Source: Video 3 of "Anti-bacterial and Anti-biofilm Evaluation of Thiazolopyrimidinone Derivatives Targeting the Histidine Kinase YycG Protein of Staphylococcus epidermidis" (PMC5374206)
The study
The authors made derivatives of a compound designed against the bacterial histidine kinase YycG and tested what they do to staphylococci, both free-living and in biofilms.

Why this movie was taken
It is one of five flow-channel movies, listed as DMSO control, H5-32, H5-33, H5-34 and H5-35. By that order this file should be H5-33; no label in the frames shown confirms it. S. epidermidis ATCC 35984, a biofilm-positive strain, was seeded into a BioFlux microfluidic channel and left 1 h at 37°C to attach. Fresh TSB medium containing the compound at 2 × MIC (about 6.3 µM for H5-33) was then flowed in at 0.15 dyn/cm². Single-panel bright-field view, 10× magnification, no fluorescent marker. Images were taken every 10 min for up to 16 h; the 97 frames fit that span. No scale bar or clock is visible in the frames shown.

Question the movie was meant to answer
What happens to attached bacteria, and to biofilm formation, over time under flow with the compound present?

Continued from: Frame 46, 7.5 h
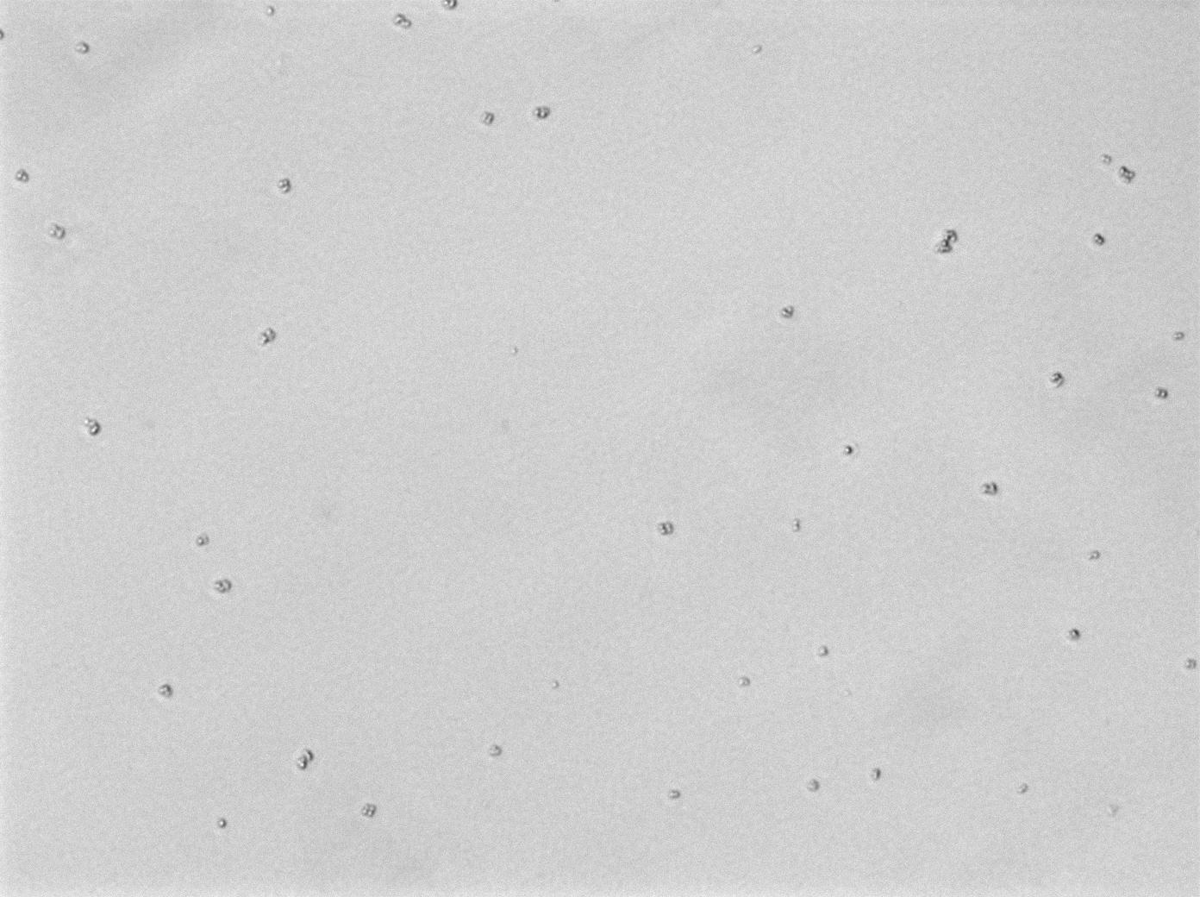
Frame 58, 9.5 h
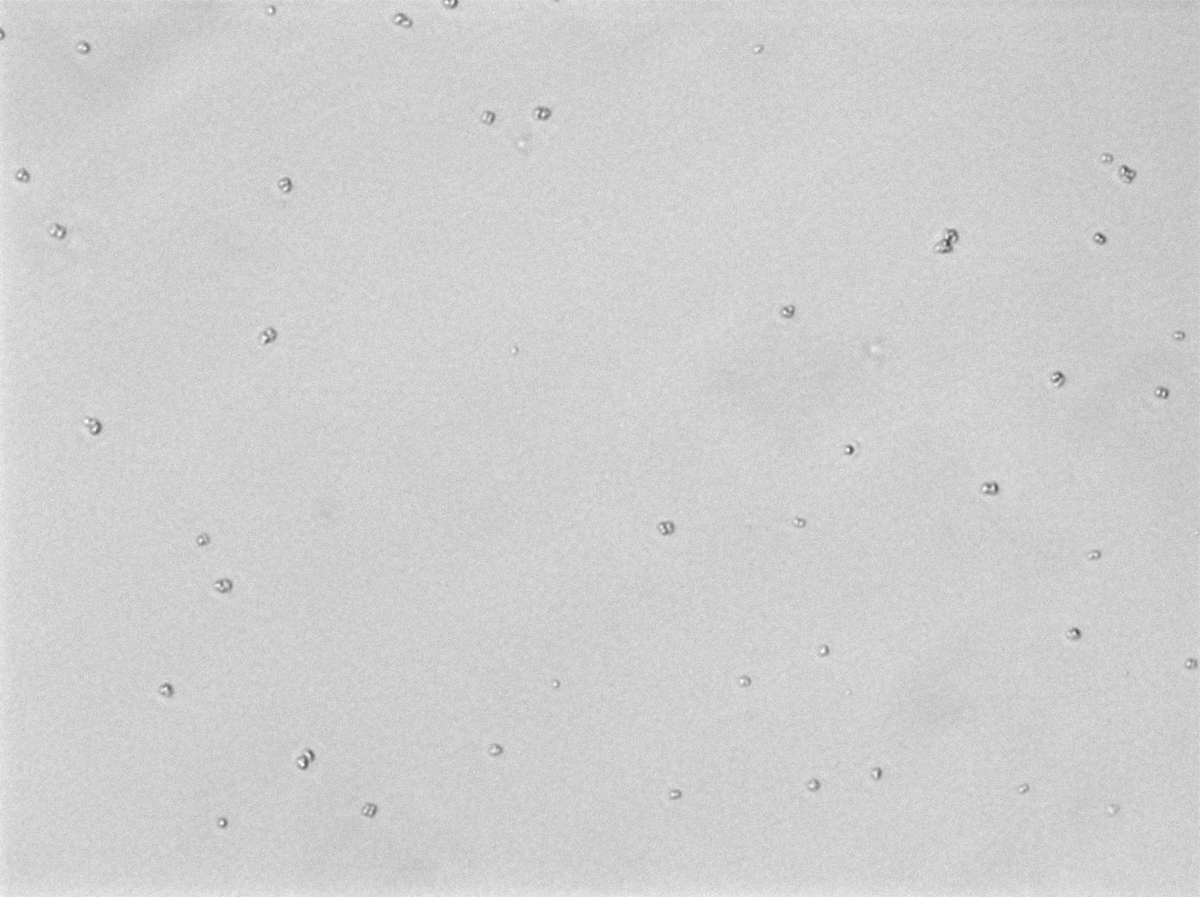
The arrested population keeps its hold but still does not build: all of the roughly 45 groups remain in place through 9.5 h, and none has clearly enlarged or gained a cell. The survivors' anchors therefore last for hours without matrix-backed growth being visible, and detachment has paused again. If YycG is blocked as intended, the cells probably still cannot remodel their walls enough to divide, but unchanged bodies would look the same if they were dead.

The small recruited pair right of centre shifts slightly and swings back to crosswise early in the interval, so its upright position was not a lasting reattachment as I suggested. It is probably tethered at one flexible point, and movement in the flow can turn it without freeing it.

Recruitment remains negligible. A large dense clump lands against a left-hand founder at 8.0 h and is gone ten minutes later, yet the founder stays, so its anchorage withstands contact as well as shear. A smaller dense body at 9.2 h and a faint one left of centre at 8.2 h also fail to stay. Blurred spots at 9.5 h are probably material drifting above the surface rather than new attached cells.

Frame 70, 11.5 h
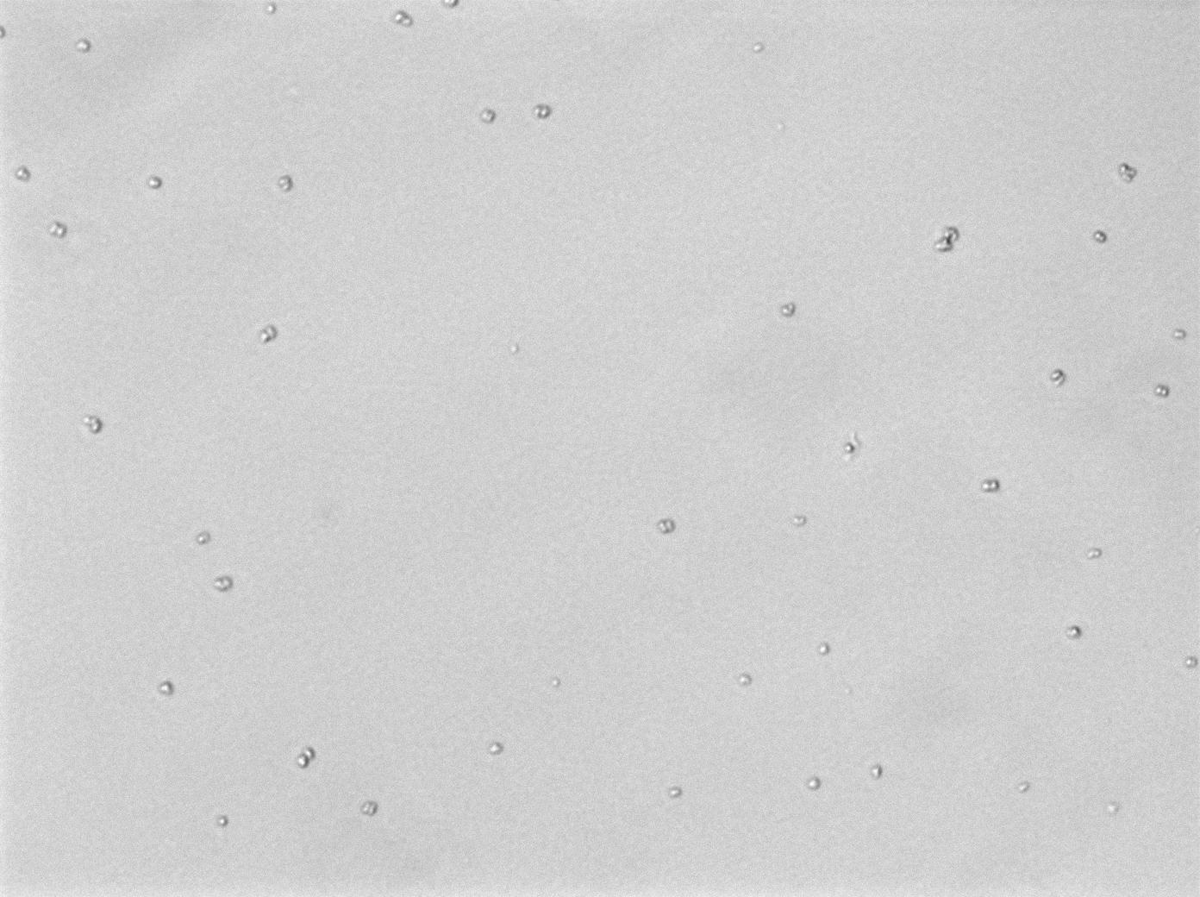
The attached population is still arrested and now shows slow turnover: it loses one weakly held founder and briefly gains others from the flow, but none visibly builds. The small group beside the darker cluster at the far upper right lasts through 10.8 h and is gone by 11.0 h. It leaves no ghost, so detachment is more likely than lysis, and more than 10 h of residence did not guarantee a lasting anchor.

A multicellular group touches down beside a founder near the left edge at 11.2 h and is gone ten minutes later; a smaller group is on bare surface nearby at 11.5 h. That one probably also came from upstream; whether it secures itself is not yet known.

A pale, thin appendage develops from about 9.7 h on the compact founder right of centre, where a faint speck had long sat at its edge. It is forked by 10.2 h and swings and changes shape between images, so it is flexible. Its extent hardly increases to 11.5 h, so trapped strand-like material remains possible, as does material leaking from a damaged cell; it does not look like coccal division. The other founders, about 44, keep their size, so arrest persists but viability remains unresolved.

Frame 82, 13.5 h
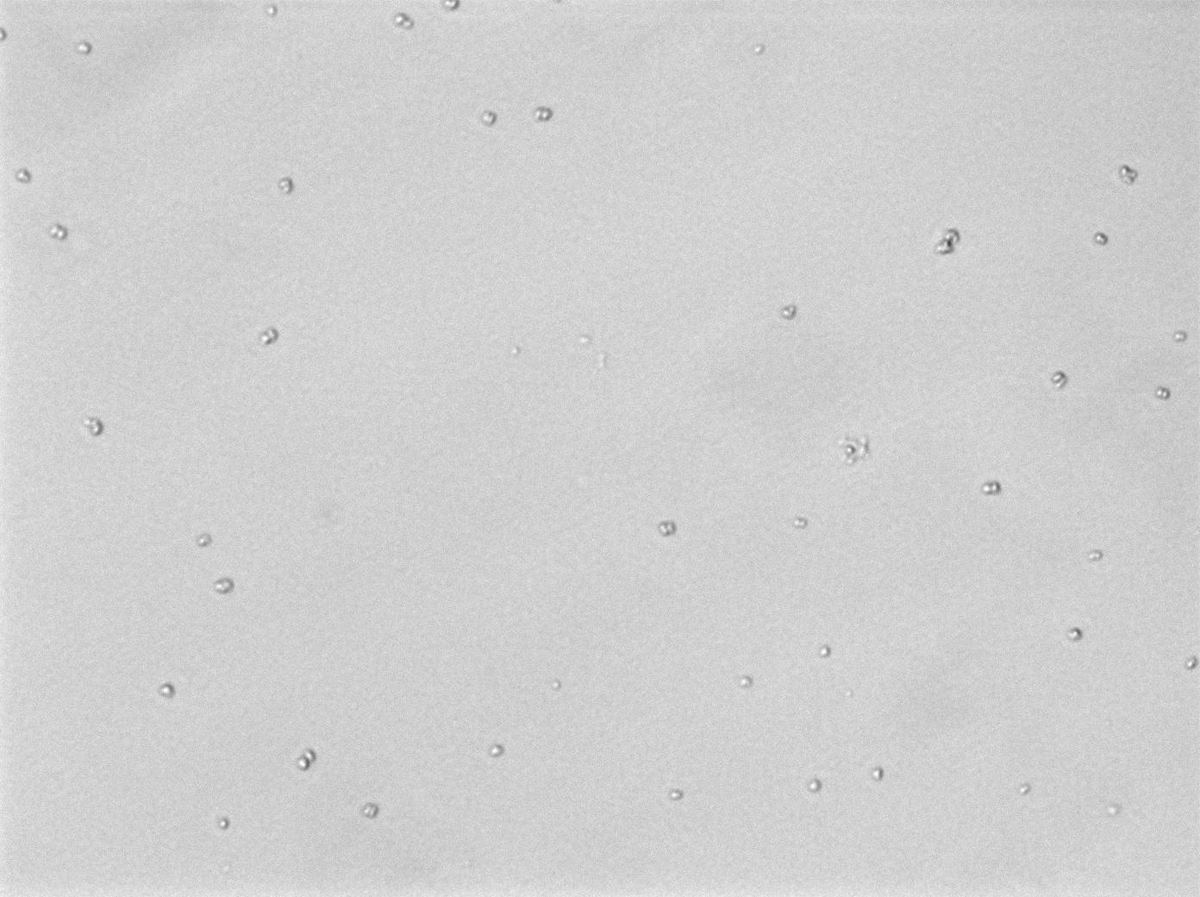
One attached site now departs from the general arrest, and a separate slender cell begins to multiply on bare surface. The compact founder right of centre with the appendage becomes the centre of a loose, enlarging tuft: the appendage changes shape through 12.5 h, and pale pieces then surround the darker body by 13.5 h. The added area roughly quadruples between 12.5 and 13.5 h, which makes inert trapped debris unlikely. The pieces are thinner and paler than the staphylococcal founders and do not form a compact coccal cluster.

Left of centre, one slender body settles by 12.5 h and is clearly rod-like at 12.7 h. It becomes two joined bodies by 12.8 h and three by 13.3 h, staying close together while shifting position. That sequence reads as growth and division of a loosely held cell, though a body added from the flow cannot be excluded. A rod-shaped contaminant is therefore plausible, and the tuft may be the same kind of cell growing around a founder; misshapen staphylococci that escaped the compound remain possible.

The small group that had settled at the upper left by 11.5 h is gone by 11.8 h, so it did not secure itself. The other 40 or so founders keep their places and sizes, so arrest still dominates.

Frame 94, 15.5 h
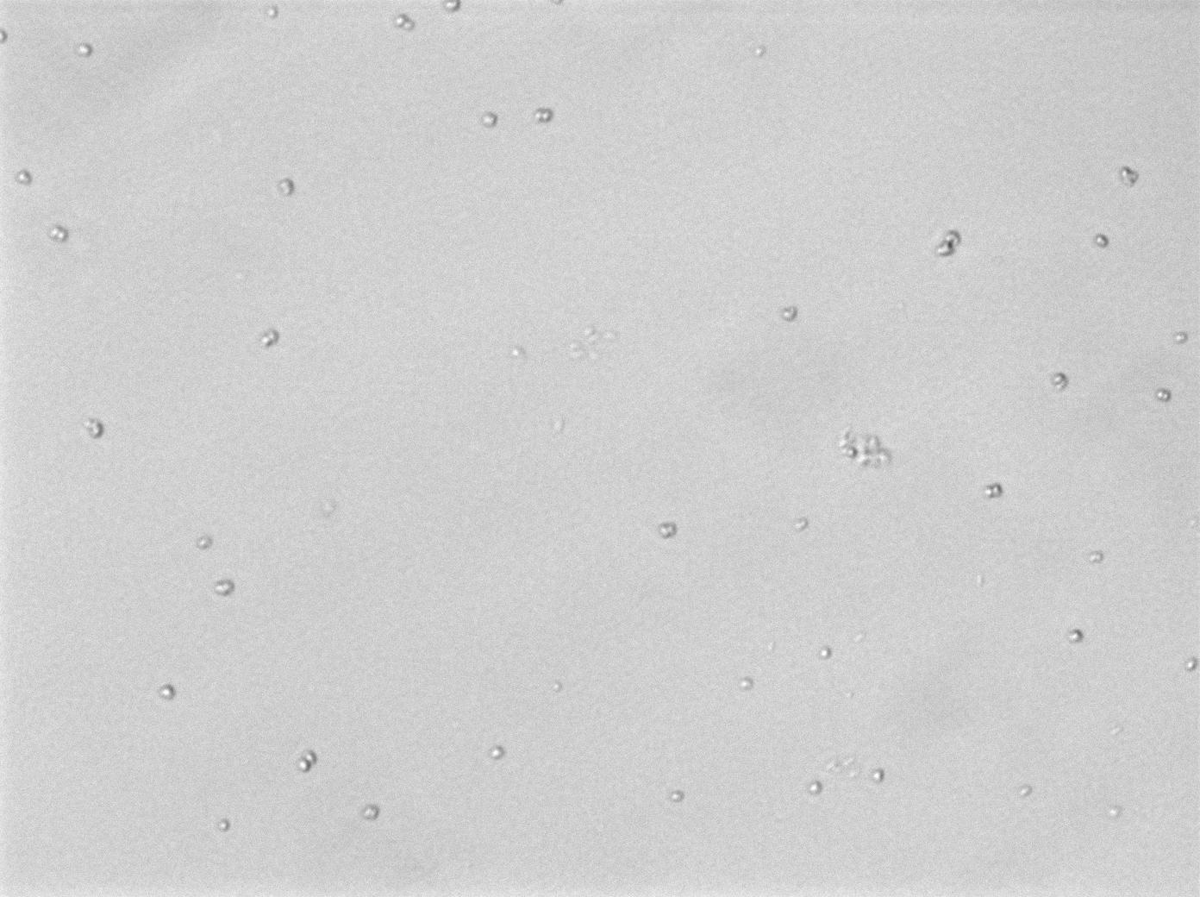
A second, growing population is now establishing itself among the arrested founders. The tuft's total extent more than doubles. The pale, slender bodies left of centre increase from about three to a loose group of six or more, and another such group builds up between two founders at the lower right, from a single body at 13.7 h to two by 14.8 h and several by 15.5 h. Similar gradual increase at separate sites favours division with daughters staying nearby, at roughly one doubling an hour or a little slower, though recruitment from the flow could contribute.

The tuft trails out by 14.5 h, folds back, spreads into two arms by 15.2 h and then gathers again, so its members are flexibly joined rather than packed in a firm microcolony. The DMSO control's staphylococci instead built compact, rounded microcolonies of cocci. The slender bodies could be contaminants or altered staphylococci able to grow despite the compound; bright field cannot tell.

The 40 or so compact founders all stay without enlarging, so their arrest persists.

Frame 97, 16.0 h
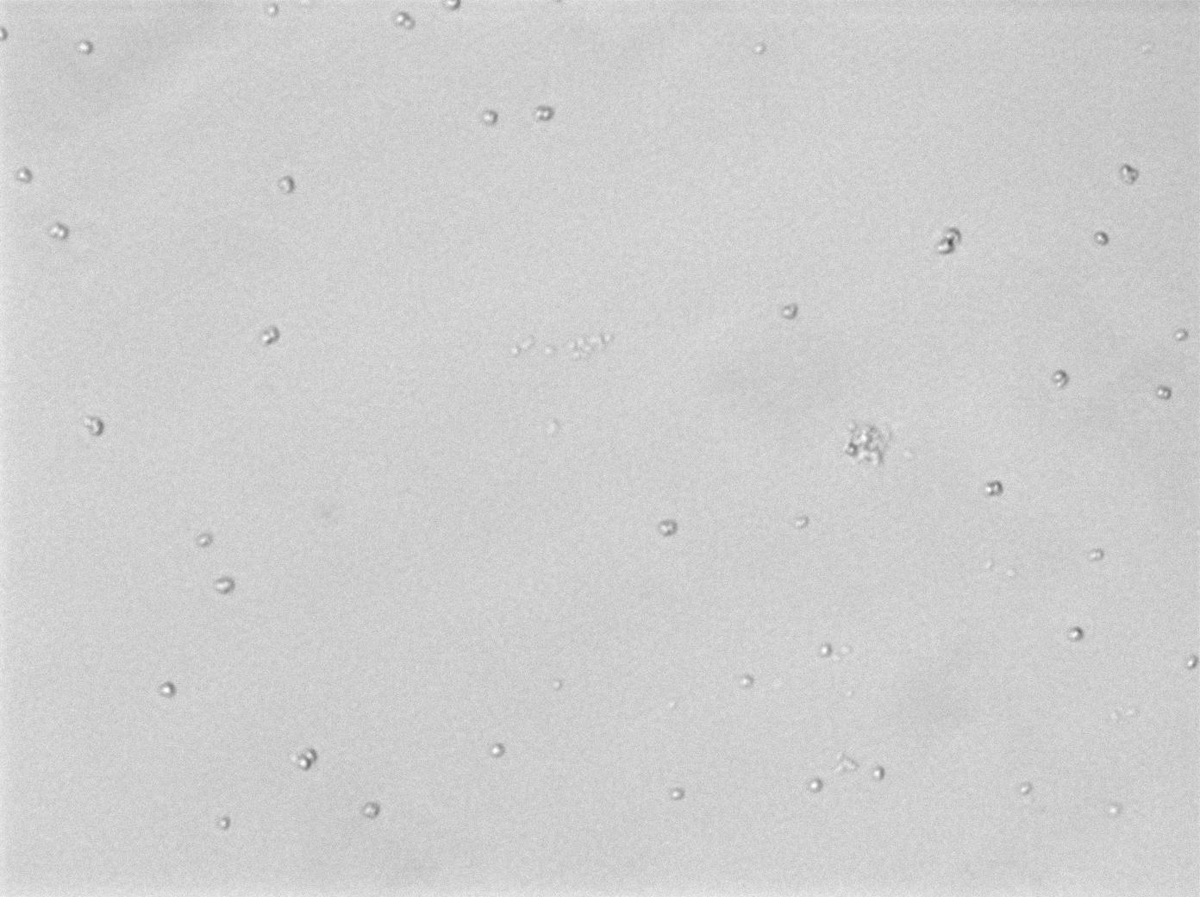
The slender second population keeps multiplying beside founders that remain arrested. Left of centre, about six bodies become a string of nine or so in half an hour. To the right and at the lower right, two lone rods each become two bodies by 15.8 h, and both pairs then move slightly apart, so division is now better supported than recruitment. The tuft also rounds up into a denser cluster.

These newcomers hold on weakly. A short string beside a lower-right founder grows until 15.8 h and is mostly gone by 16.0 h, and two bodies below the tuft last only one image.

Visible growth nearby argues that the medium still supports life, so starvation poorly explains the founders' arrest. A rod-shaped contaminant is my leading guess: YycG is largely confined to low-G+C Gram-positive bacteria [PMC3262814], so many others might escape a compound aimed at it. Similar slender bodies appear late in the H5-32 channel, which could mean a shared source. Altered staphylococci remain possible.

After 16 h, about 40 founders persist without forming a staphylococcal biofilm, whereas the DMSO control's field is almost filled by dense biofilm from about 13.5 h. That contrast strongly supports inhibition by the compound, although viability remains unknown.

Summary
Attached staphylococci normally build a biofilm by dividing in place and binding daughters together with adhesins and PIA, while flow removes loose cells. The DMSO control does this: its cells divide within the first hour, form microcolonies by 2.5 h and nearly fill the field with dense biofilm by about 13.5 h. Here attachment was sorted by strength, but building never began. About 80 founder groups fell to about 50 by 0.5 h, mostly in the first ten minutes, as weakly held cells detached. Between 1.7 and 11.5 h the remainder slipped from about 50 to 44, with groups lost singly, usually whole and without ghosts. Some pivoted on partial anchors, and arrivals from the flow rarely stayed. No compact founder clearly enlarged, which fits a growth block such as failed YycG-dependent wall remodelling, though the target is not visible.

From about 9.7 h an appendage on one compact founder developed, and it became a loose tuft by 13.5 h. Slender, pale bodies appeared elsewhere from 12.5 h and multiplied through 16 h, probably contaminants or altered staphylococci. About 40 founders ended as persistent, unexpanded bodies.

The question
The movie answers it well when set beside the control. Attached cells suffered an early loss (0.0 to 0.5 h), then held firmly without expanding (compare 1.7, 5.5 and 11.5 h), and formed no confluent staphylococcal biofilm by 16.0 h. The control at 1.0, 2.5 and 13.5 h shows what was prevented, and all four compound channels lack staphylococcal biofilm, so sustained arrest by the compound is the best reading. The supplement's list order makes this file H5-33.

The early loss is not good evidence for the compound, because the other three compound channels lost fewer cells than this one and no more than the control. Nor does steady attachment mean stronger adhesion: control founders left their places as they grew, while arrested ones stayed. The movie cannot separate arrest from death, show matrix, or confirm YycG inhibition. The late growth at 16.0 h leaves escape from inhibition unresolved.

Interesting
First, slender bodies multiply from about 12.5 h beside arrested founders, with single rods becoming pairs (12.7 to 12.8 h; 15.7 to 15.8 h). They could be contaminants lacking the target, or resistant or misshapen staphylococci; similar bodies late in the H5-32 channel hint at a shared source. I am confident something grows, but only moderately that it is a contaminant. Plating and sequencing the effluent, higher magnification and species-specific FISH would decide; survivors' MIC would test resistance.

Second, founders persist for up to 16 h without obvious lysis. S. aureus depleted of this pathway cannot stay viable, yet keeps its gross shape while its walls thicken and its septa are misplaced [PMC3046168], so these may be dead but intact cells. Dormancy fits equally: earlier YycG inhibitors needed about 4 to 16 times their MIC to kill this strain [PMC4057637], more than the 2 × MIC used here. Live/dead staining, compound washout and electron microscopy of septa would separate them.

Third, arriving cells almost never stay, yet one pair that lodged at 0.7 h kept its place to the end while swinging on a flexible point. Exposure may reduce surface adhesins, or flow may simply outcompete weak contact. Confidence is low. Flowing treated and untreated cells over clean surfaces, with an *atlE* mutant and PIA staining, would test this.

